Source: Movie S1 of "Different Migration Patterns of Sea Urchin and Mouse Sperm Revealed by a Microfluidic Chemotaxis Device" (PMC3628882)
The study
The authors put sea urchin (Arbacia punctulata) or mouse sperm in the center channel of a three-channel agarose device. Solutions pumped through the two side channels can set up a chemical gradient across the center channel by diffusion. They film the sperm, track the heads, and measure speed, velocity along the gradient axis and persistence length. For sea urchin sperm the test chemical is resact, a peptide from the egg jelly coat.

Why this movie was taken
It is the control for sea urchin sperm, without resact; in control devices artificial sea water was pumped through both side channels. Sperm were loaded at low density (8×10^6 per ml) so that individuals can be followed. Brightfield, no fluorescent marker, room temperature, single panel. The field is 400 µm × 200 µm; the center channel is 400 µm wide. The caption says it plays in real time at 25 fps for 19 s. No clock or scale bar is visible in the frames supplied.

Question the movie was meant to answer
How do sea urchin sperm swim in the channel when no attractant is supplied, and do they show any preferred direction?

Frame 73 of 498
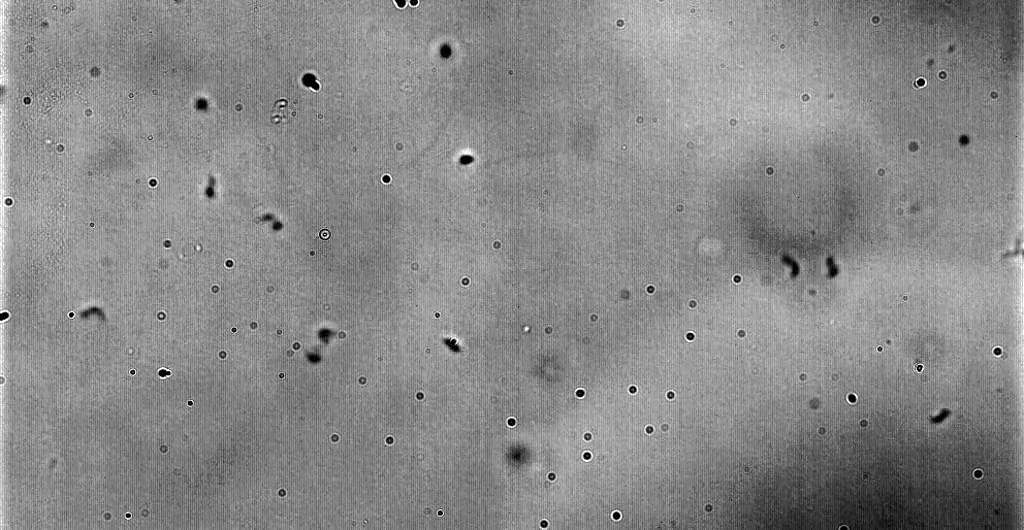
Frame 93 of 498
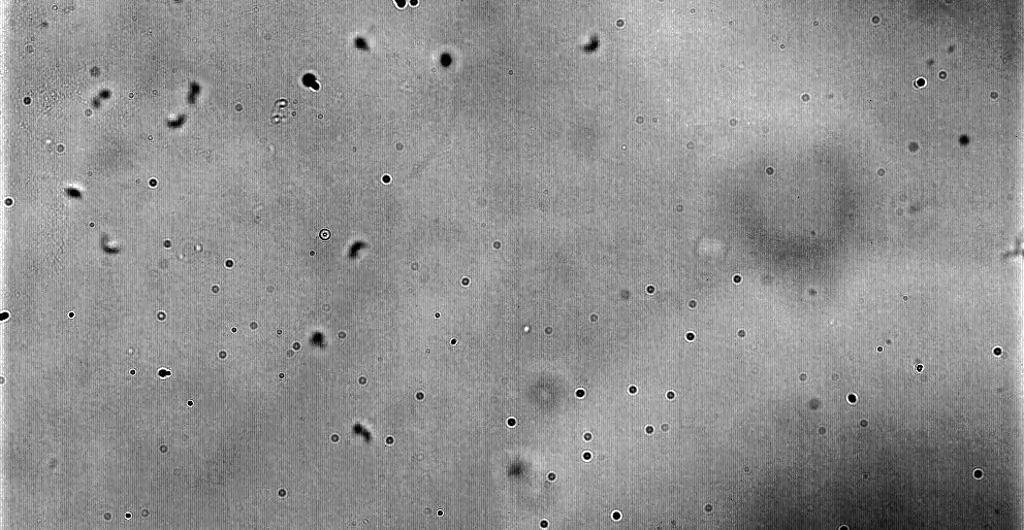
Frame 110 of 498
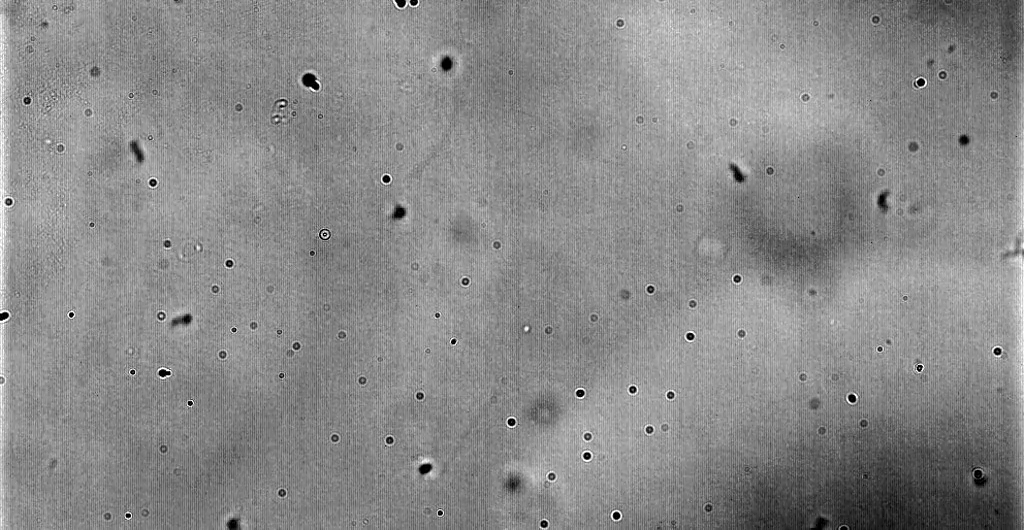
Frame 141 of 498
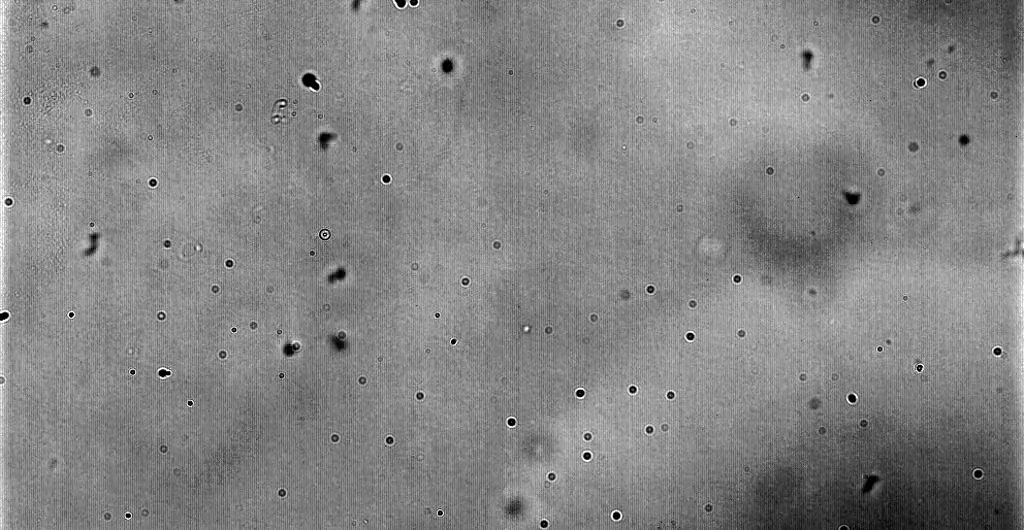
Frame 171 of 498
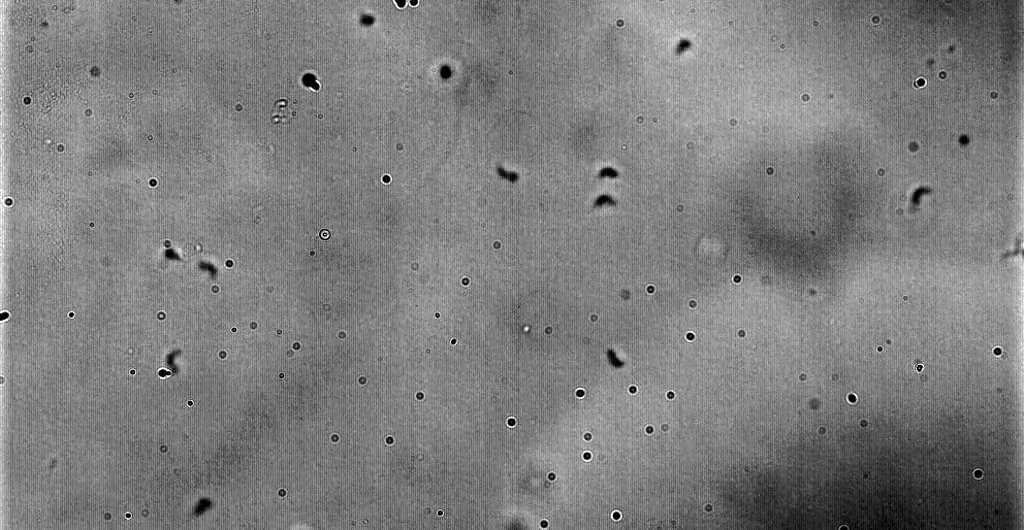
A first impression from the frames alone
Reversible flagellar arrest without resact. Seen: about a dozen stops in which the head becomes compact and the flagellum appears as a still thread, after which nearly every cell swims off. Stops last 0.2-3.6 s. The longest starts within about 0.1 s and ends within one frame at over 200 µm/s. During that stop, head and thread drift together at the immotile sperm's rate, which argues against firm sticking. Established knowledge: high calcium can make sea urchin flagella quiescent. Inference: the axoneme has a spontaneous, all-or-none off state that would interrupt swimming and mimic signalling events in tracking data. Calcium is not measured, and brief surface contact could still trigger some stops.

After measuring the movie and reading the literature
Sea urchin sperm briefly stop, then restart
In one control movie without attractant, 15 stops of swimming sea urchin sperm were found, lasting 0.16 to 3.6 s; in 11 of them a still tail can be seen, and all 14 stops that end within the movie are followed by renewed movement, but the cause was not tested.

The cause of these stops could not be tested here: there is no calcium signal, no high-speed view of the tail, no change of light or calcium, and no measure of distance to the surface. What can be tested is whether the stops are real.

They are. Sea urchin sperm in the control movie circle at about 260 µm/s. Fifteen stops of swimming cells were found, lasting 0.16 to 3.6 s, median 0.32 s, and all 14 that end within the movie are followed by movement. A stricter automatic test kept 11 of 15; four stops, two of them among those it dropped, were followed by eye. Frames are not repeated and the speed fits 25 fps.

Averages registered on the head show a still thread in 11 of 15 stops. A normally beating flagellum would blur. The thread passes to one side of the head in 10 of 11 cases, the side that puts the head inside the common swimming turn (129 of 149 tracks clockwise). A held basal bend would look like this. The angles were chosen by eye, the longest stop has only a small offset, and S3 offsets have mixed signs, so the shape is suggestive.

Two parts of the first reader's argument do not generalise. The first-frame restart exceeds 200 µm/s in 1 of 14 stops, and some stops begin and end over several frames. Drift varies: the longest stop moves at nearly twice the immotile sperm's rate, one does not drift, one goes the other way. Surface contact is therefore not excluded. The paper states a mid-channel plane, but one-handed circling suggests swimmers near a face.

With resact, Movie S3 contains at least one clear case, frames 71-130, so arrest is not special to the control. Rates cannot be compared, and S5 is too sparse.

The text and Figures 2-4 do not report pauses; only cells with beating flagella were tracked. Figure 1 and Figures S1-S3, on device and gradients, were not opened.

The nearest paper opened describes an arrested, non-propagating bend and cites the 1979-80 work on sea urchin quiescence. I recall, but could not retrieve, a 1980 paper on intermittent swimming in live sea urchin sperm. The best reading, about 60%, is a further example of this known state in one unstimulated Arbacia sample; contact-triggered stopping is the main rival, about 30%.

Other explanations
1. Brief contact or weak adhesion to a surface triggers or holds the stop (about 30%; it may act together with quiescence). For: predominantly one-handed circling suggests surface-bound swimmers (inference); the 456-476 stop does not drift; in S3 many cells sit for seconds. Against: a held head alone would leave a beating, blurred tail, yet 11 of 15 show a still thread; the longest stop moves about 26 px together with its thread; the authors say sperm do not bind agarose and state a mid-channel imaging plane. The glass face is not covered by that statement. Needed test: focal height of stopped cells; not possible with one plane.
2. Dying or energy-depleted cells (under 5%): 14 of 14 move again.
3. Tracking or projection artefact (under 5% for the whole set): may explain one or two of the 4 stops without a thread, not the 11 with one. No repeated frames.
4. Residual resact (under 5%): by the methods, sea water was in both side channels; the movie cannot test it.

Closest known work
Nearest paper opened: PMC10061002, calaxin in demembranated, reactivated sperm. Same: a flagellum held with one bend that does not propagate, likened there to the sea urchin quiescent pattern of Goldstein 1979 and Gibbons & Gibbons 1980. Differs: demembranated and drug-treated; here, live unstimulated Arbacia that restart.
PMC2110529, Gibbons & Gibbons 1980, 'Calcium-induced quiescence in reactivated sea urchin sperm': seen in the a check reference list, not opened.
B. H. Gibbons 1980 on intermittent swimming in live sea urchin sperm: recalled from memory, not retrieved by two title-like searches. A strong lead; if it says what I recall, little is left as new.
PMC4354980 (abstract opening only): transient attachments in mouse sperm.
PMC7067495 (passages): models a possible high-calcium state it links to quiescence.
PMC4557273 (abstract only): 3D tracking of sea urchin sperm, no pauses in the part read.
PMC6249098, PMC10652287, PMC10668965 (passages searched): nothing closer.
Left as new: only the count, durations and hooked shape of such stops in this one unstimulated Arbacia sample.

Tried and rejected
Frame duplication or frame-rate error: rejected. Drift as general proof against adhesion: rejected, since stops drift differently. Sharp one-frame restart as a general property: rejected, 1 of 14 above 200 µm/s. Rate comparison with S3: not usable. The immotile sperm as a shape control: offset on the opposite side (-4.7 µm), but one cell with a nearly round head image and a curved tail.

